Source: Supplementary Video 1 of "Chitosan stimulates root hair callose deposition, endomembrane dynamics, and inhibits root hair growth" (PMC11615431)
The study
The authors treat Arabidopsis thaliana seedlings with a low (0.001%) or high (0.01%, HCC) concentration of chitosan, an immunity elicitor, and examine root hair growth, cell wall callose, signalling and intracellular dynamics.

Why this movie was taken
It follows calcium in the root hairs and root of a living seedling expressing the calcium reporter R-GECO1 (brighter when calcium rises), first in mock solution (liquid ½ MS medium), then in HCC, exchanged by perfusion during imaging on a spinning disc microscope. Single panel, false coloured in Green Fire Blue: dark blue is low signal, green to yellow-white is high. The label at upper left gives the time and treatment (first frame 00:00 min mock, last 07:00 min HCC). The methods state 7 min per treatment, captured every 1 s; the 422 frames suggest about 2 s per frame here and a clock that restarts at HCC, but this is not confirmed. A fast-scanned 30 s part may have been removed. Scale bar 100 µm.

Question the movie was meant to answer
Does the calcium signal in root hairs and the root differ between mock and HCC, and if so when and where?

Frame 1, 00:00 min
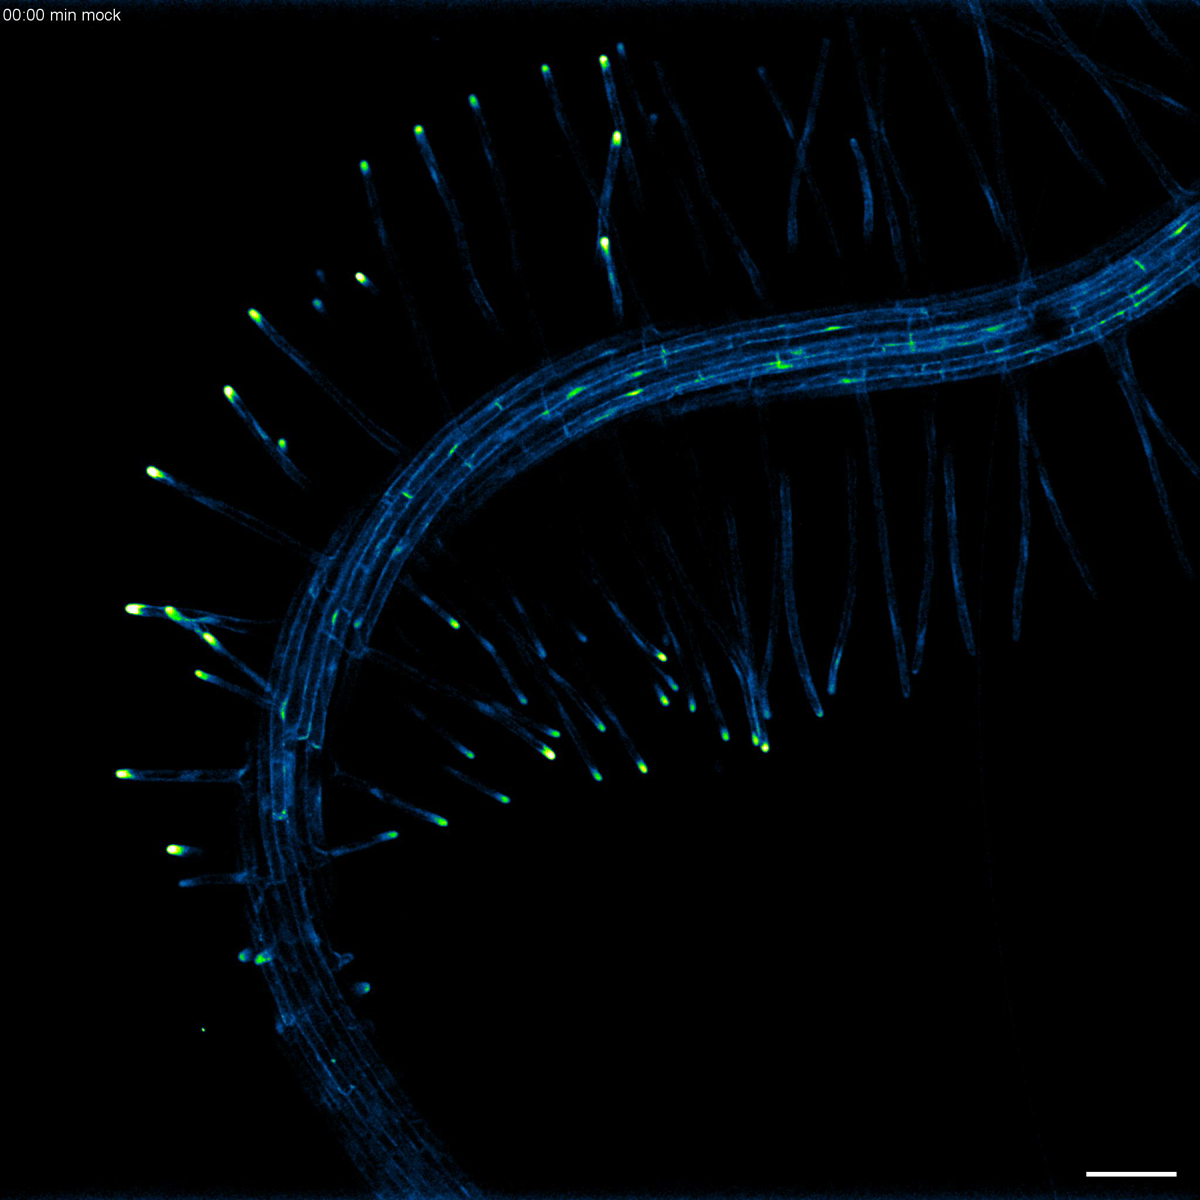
This is a living Arabidopsis root whose epidermis sends out root hairs, single tubular cells that enlarge the surface for uptake and grow only at their tips. In growing hairs, other work shows that calcium enters through channels at the apex, where it helps direct vesicle delivery and actin, while RHD2/RBOHC-derived reactive oxygen and wall loosening feed back on it (PMC9359386). The hairs here form an age series: short bulges emerge nearest the out-of-frame root tip, with progressively longer hairs toward the shoot.

In mock medium, R-GECO1 is brightest at the apex of most short and mid-length hairs and falls off sharply along the shank, the tip-focused calcium gradient expected of active growth. The oldest hairs lack this cap and have probably stopped growing. Because the reporter reads intensity, dense apical cytoplasm may add to the contrast. In the root body, signal outlines the cells, consistent with thin cytosol around large vacuoles; the scattered bright spots are probably nuclei or thicker cytoplasm, though local calcium elevation is possible.

No root-wide calcium wave is evident, so this is the resting baseline. Switching to chitosan will test whether an immunity elicitor disturbs the tip gradients, triggers calcium in the root body, or both; the mock period shows the resting behaviour, but it does not by itself control for the solution exchange.

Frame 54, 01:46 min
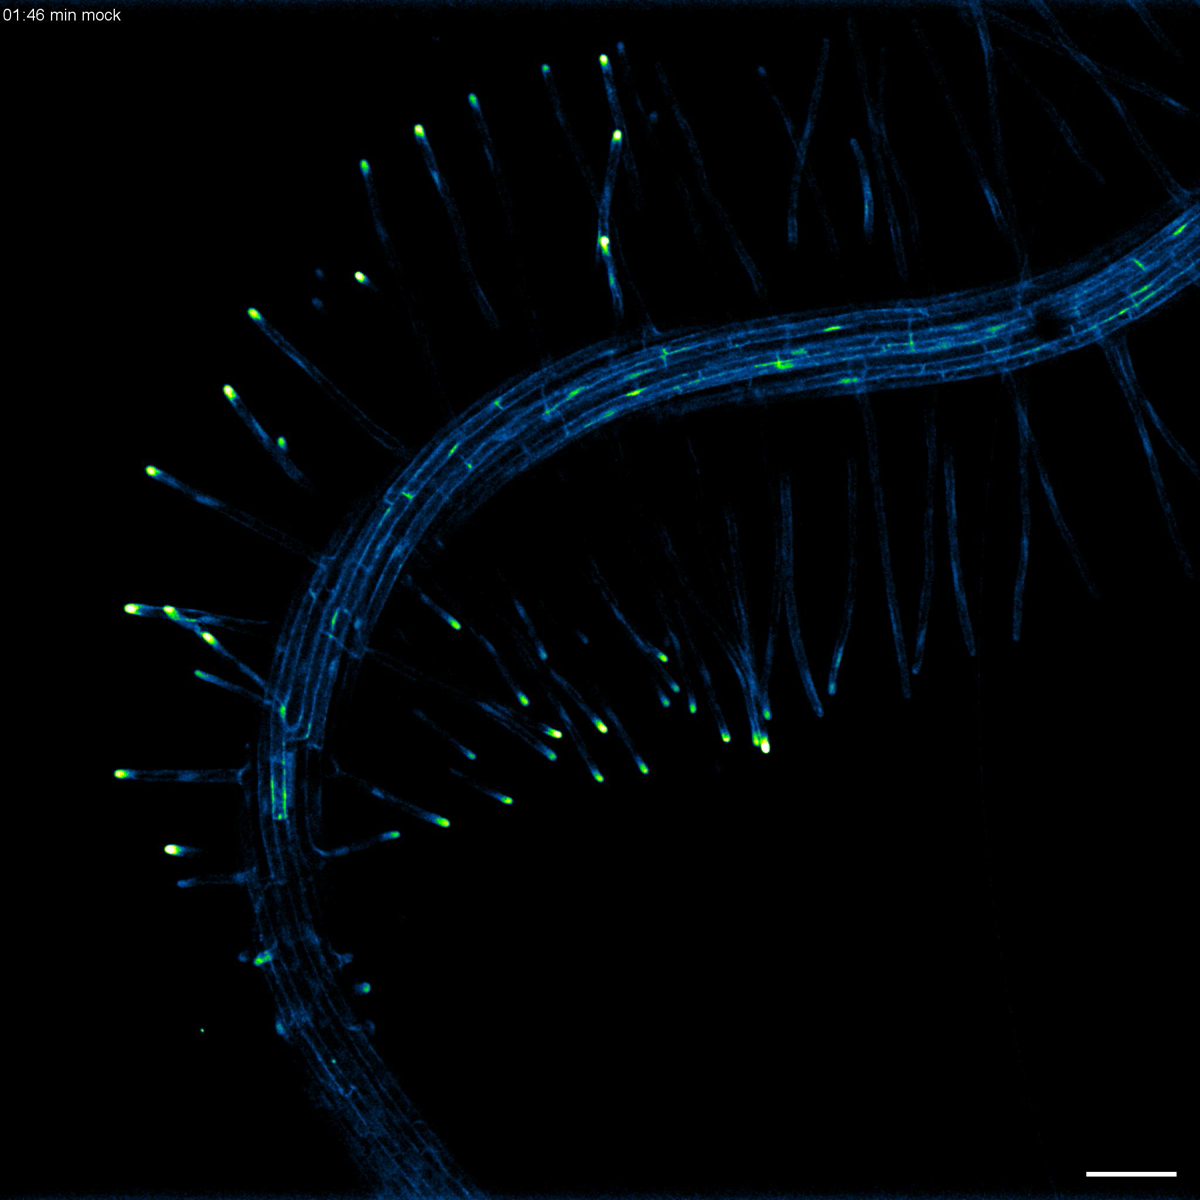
The growing hairs keep their tip calcium gradients in mock medium, but each apex pulses on its own schedule. One short hair near the youngest bulges is dim, brightens at its tip about halfway through, then fades; another peaks earlier, and two neighbours trade rank. This asynchrony argues against a shared stimulus from flow or focus and suggests that each tip runs its own cycle of calcium entry and removal. Most capped hairs repeat roughly every 25–35 s, close to the two to four peaks per minute reported for root hairs, where calcium oscillations lag growth pulses by a few seconds (PMC9359386). Apices on both sides of the root have moved outward by roughly 0.5–2.5 µm, so these pulsing hairs are growing; the oldest, uncapped hairs have not moved measurably.

Some longer hairs that first seemed uncapped flash briefly at the tip, so a missing cap in one frame does not prove growth has stopped.

In the root, one epidermal cell's margin gradually brightens without spreading to neighbours, perhaps a spontaneous calcium rise or cytoplasm redistributing. The baseline is therefore dynamic but local.

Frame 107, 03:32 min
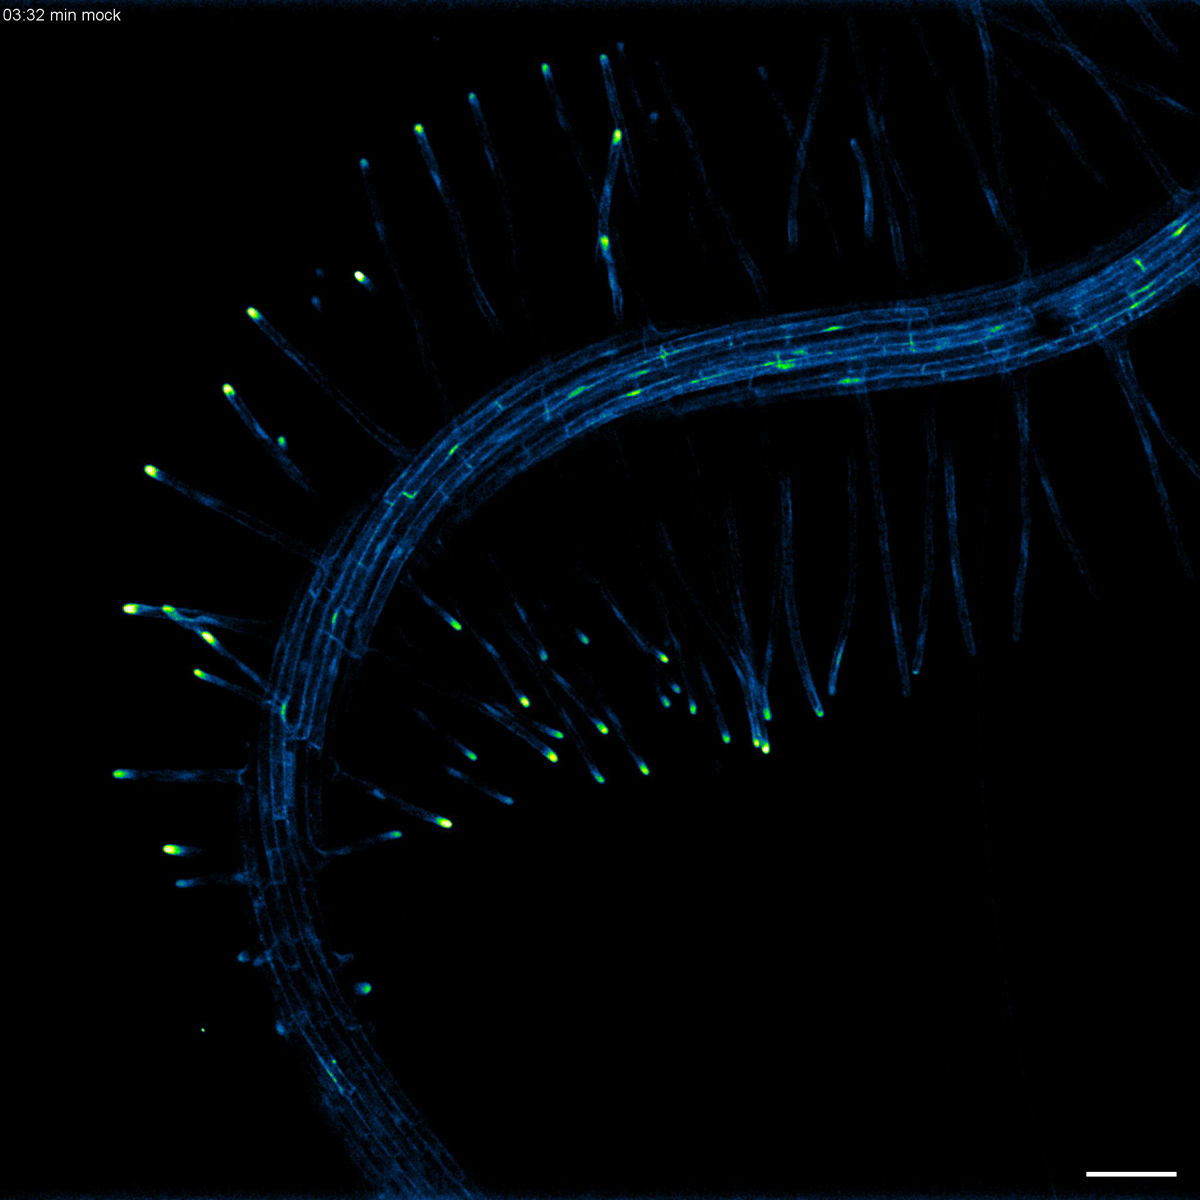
In mock medium the growing hairs keep cycling calcium independently. The hair nearest the young bulges brightens at its apex, fades, peaks again, then dims, while a slightly longer neighbour peaks when this one is low. Repetition in the same tips, with a period of about 25–35 s in most of them, strengthens the case for self-sustained cycles of calcium entry and removal. Many tips have again shifted outward by about 1–2 µm, so growth continues through these fluctuations. One long hair that lacked a clear cap now shows one.

The epidermal cell whose margin had brightened falls back toward its neighbours' level, mostly within about 20–35 s, and does not flare again in these frames. That reversal favours a spontaneous calcium transient, with pumps and exchangers clearing the ion, although moving cytoplasm remains possible. A smaller streak now appears in a cell nearer the root tip. Neither signal spreads, so isolated root flashes belong to the baseline against which chitosan must be judged.

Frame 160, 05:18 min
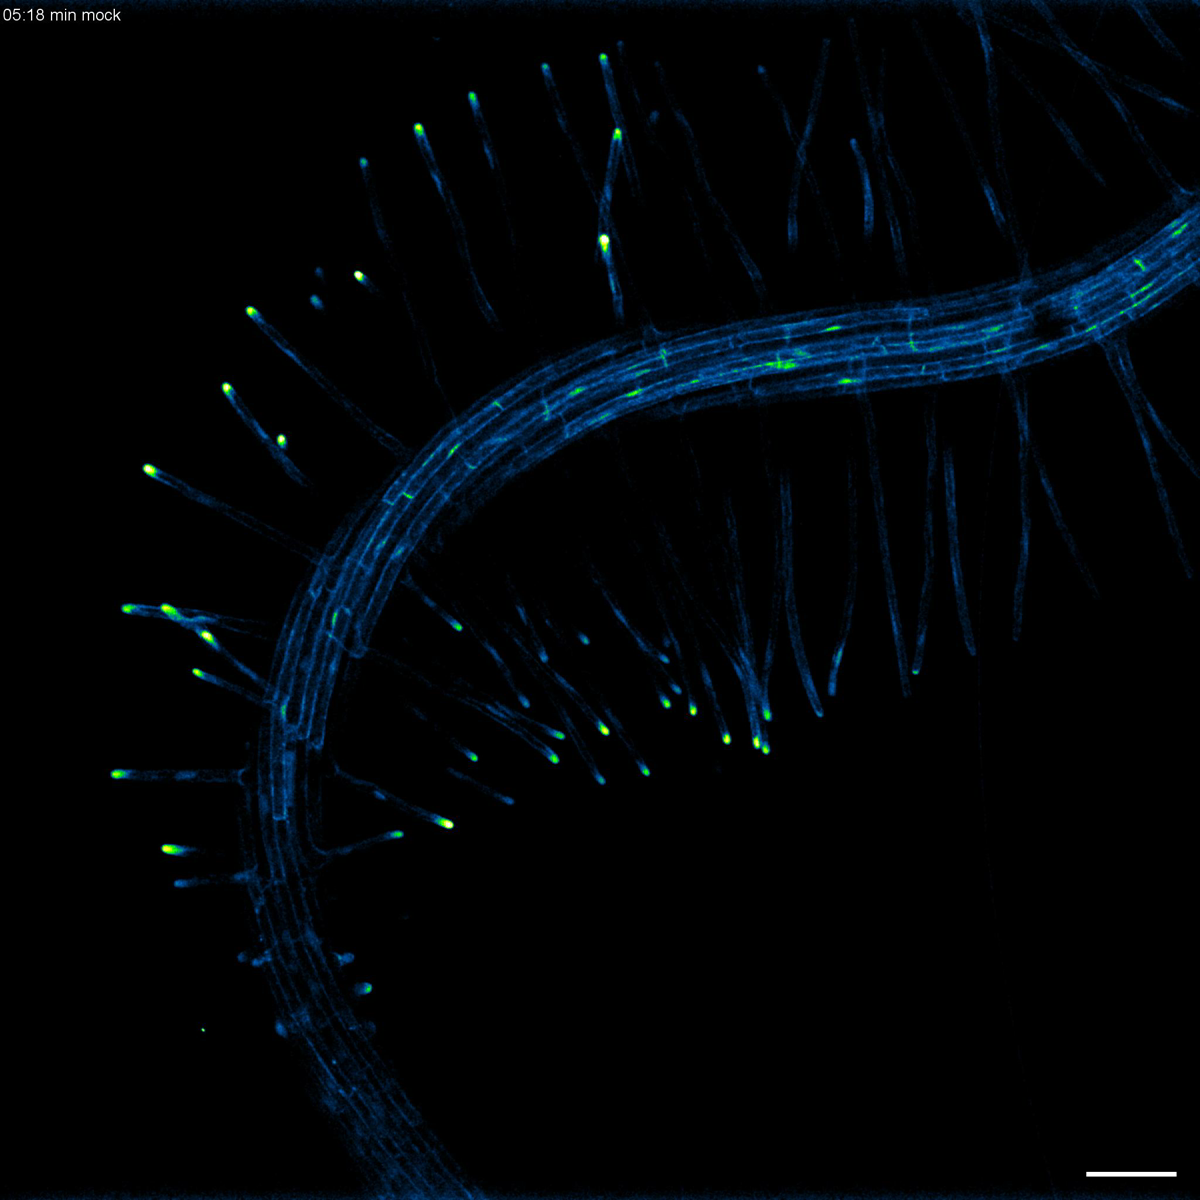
Even the youngest hairs run calcium pulses of their own while the seedling is still in mock medium. On the outer side of the root, one of two adjacent bulges rises from about 04:08, peaks near 04:42 and is dim again by 05:00. Its neighbour, brightest around 04:24, has been pulsing about every 30–36 s since the recording began. The calcium machinery is therefore active soon after a hair emerges, and the offset suggests that each cell paces itself. In longer hairs, apices dim and recover within a cycle of roughly half a minute. Many tips have advanced by about 1–2 µm, so these dips belong to ongoing growth rather than arrest.

The streak in the epidermal cell nearer the root tip extends slightly rootward by 03:50 and has faded by 04:08, consistent with another brief, confined calcium rise, though streaming cytoplasm could look similar. By contrast, many bright spots in the older root persist in nearly the same places, which favours nuclei or thick cytoplasm over calcium transients. Still no signal spreads between cells.

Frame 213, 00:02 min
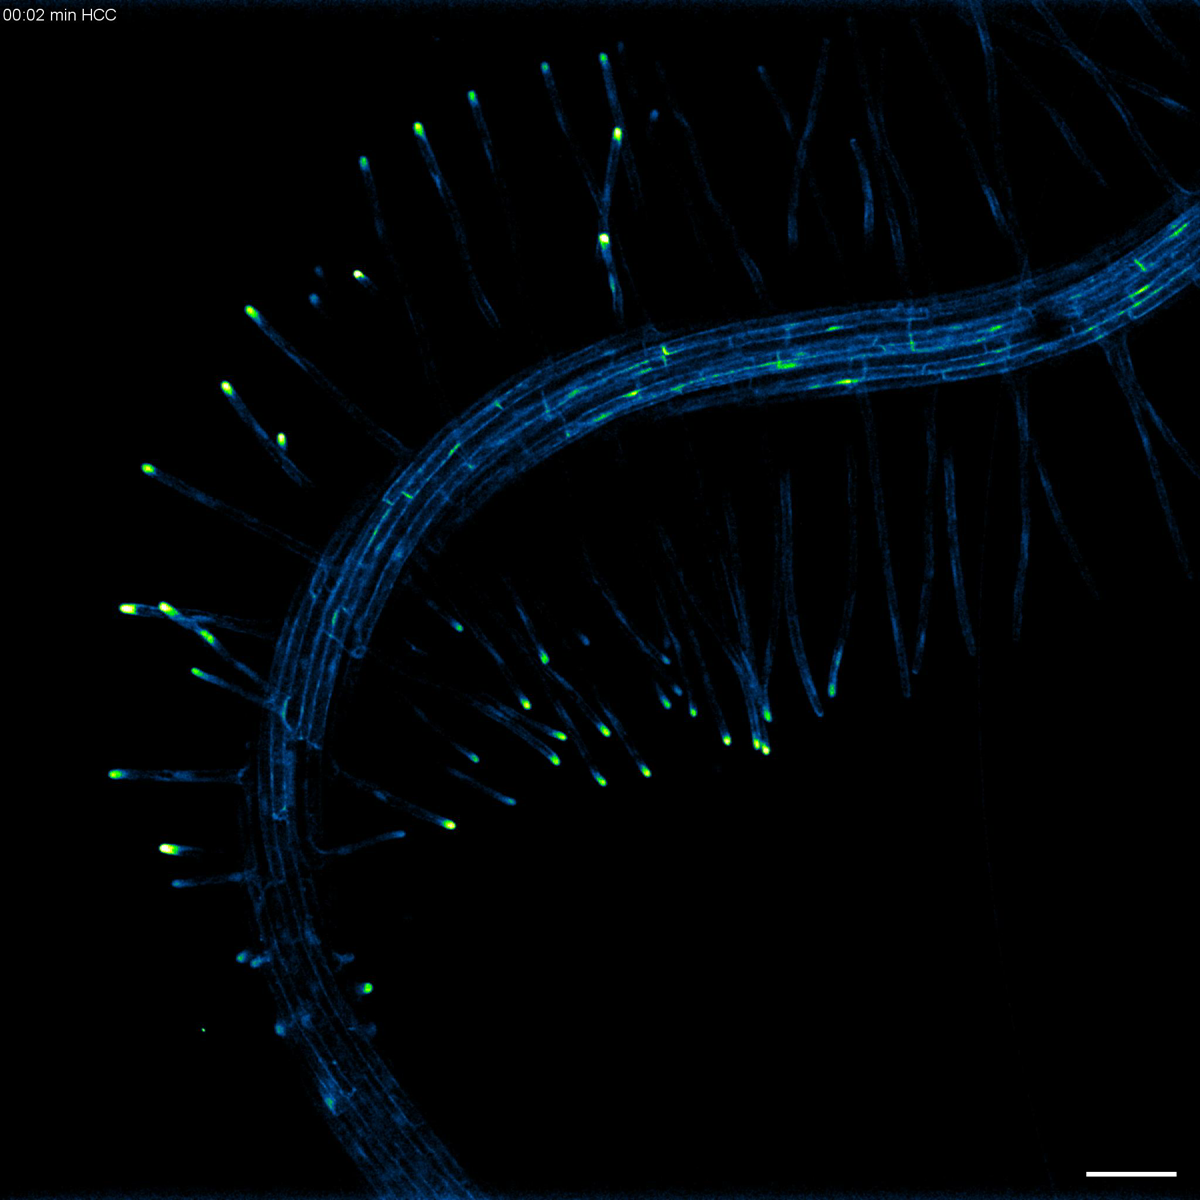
The seedling crosses from mock into chitosan with its tip calcium cycles intact, so the first HCC frame shows little yet. Bright apical caps persist on many hairs, as they do throughout mock, and chitosan may barely have reached the cells.

In the last mock minutes the outermost bulge, which peaked near 04:24, pulses again around 06:26 and once more near 06:56, so a very young hair fires repeatedly. Two short hairs, one on each side of the root, brighten near 05:54 and dim by 06:12, while others peak at different times. Many tips have advanced by a further 1–2 µm, so growth continues at roughly 1 µm per minute or a little less.

In the root, an epidermal patch below the youngest bulges is bright at 00:02. It flickered weakly in mock, near 05:36 and 06:24, and its present rise starts in the last seconds of mock, at about 06:58. It is therefore probably another spontaneous transient, perhaps in a hair cell about to bulge, although a touch response to the exchange is possible. Spread or persistence would be needed to call it a chitosan response.

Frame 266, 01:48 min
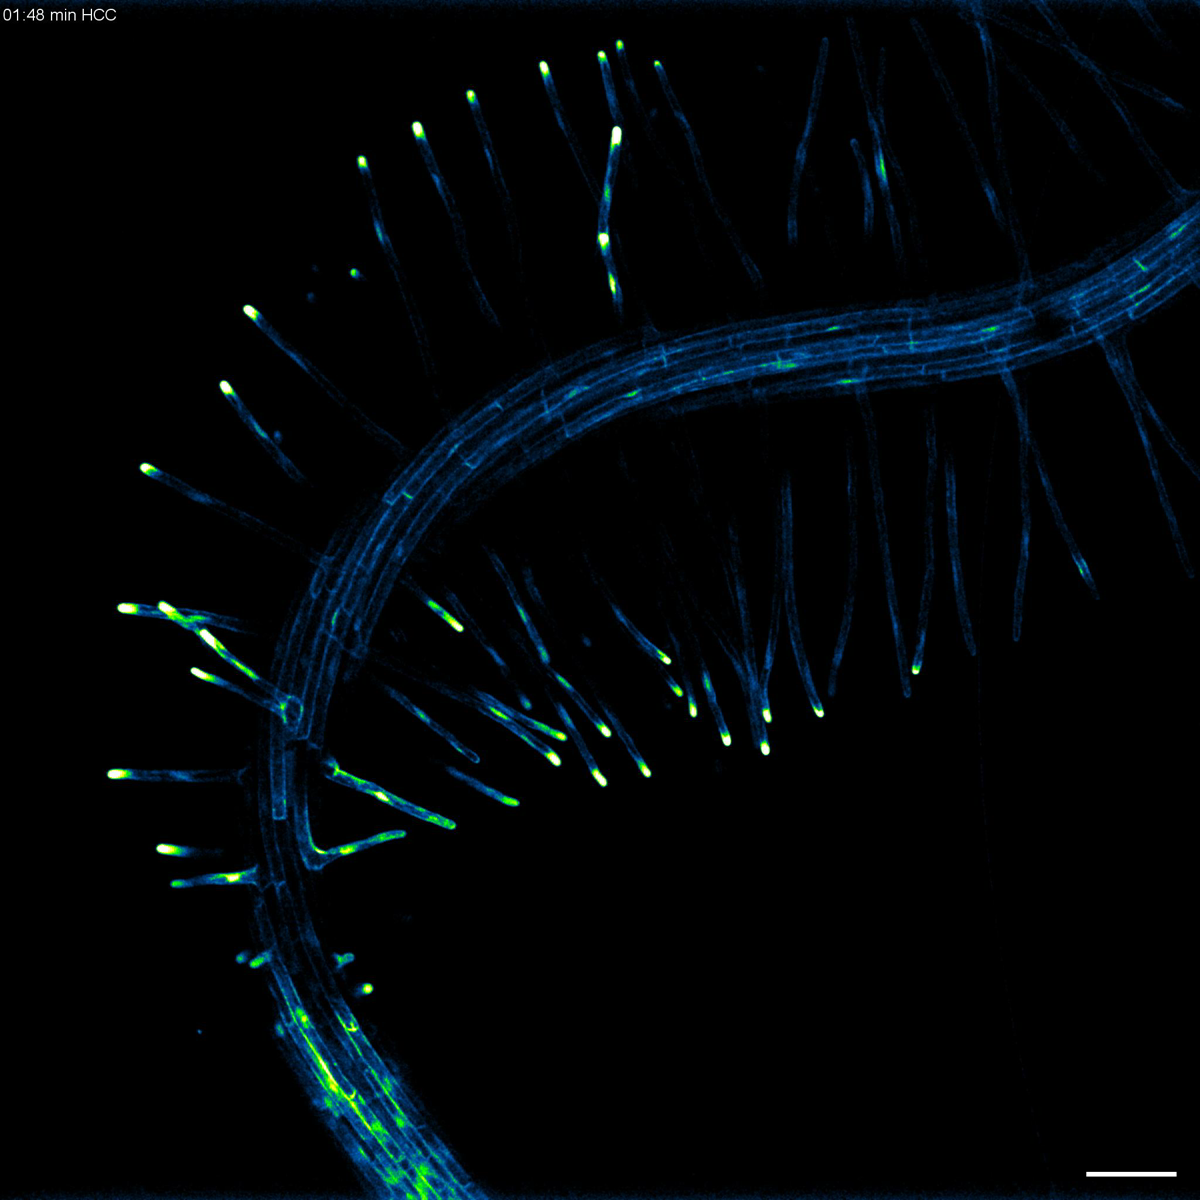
Chitosan treatment now turns tip pulses into sustained calcium and stops growth. From about 00:24 R-GECO1 signal in the root falls almost simultaneously along its length, to roughly three quarters of mock by 01:00 and lower in the young zone, while hair tips brighten. New solution probably reached the whole root within seconds. The fall could mean lower resting calcium, but cytosolic acidification could dim this indicator, which works through its chromophore's pKa (PMC3821290), and an optical change is possible.

Mostly between 00:45 and 01:25, pulses fuse into steady, bright caps, and nearly all tips stop advancing by 01:40. In short inner hairs, calcium then runs from apex to base at about 3 µm/s, reaching two bases by about 01:20 and 01:38 and outlining one hair's epidermal cell; a neighbour has already dimmed. One outer hair instead lights near its base at 01:40.

The patch from 00:02 fades by 00:40, then fires again from about 00:58. Neighbouring cells join at 01:10–01:20, and the zone reaches the bulges by 01:48; the mature root does not rise. Probably chitosan perception opens calcium channels, with a regenerative relay along hairs.

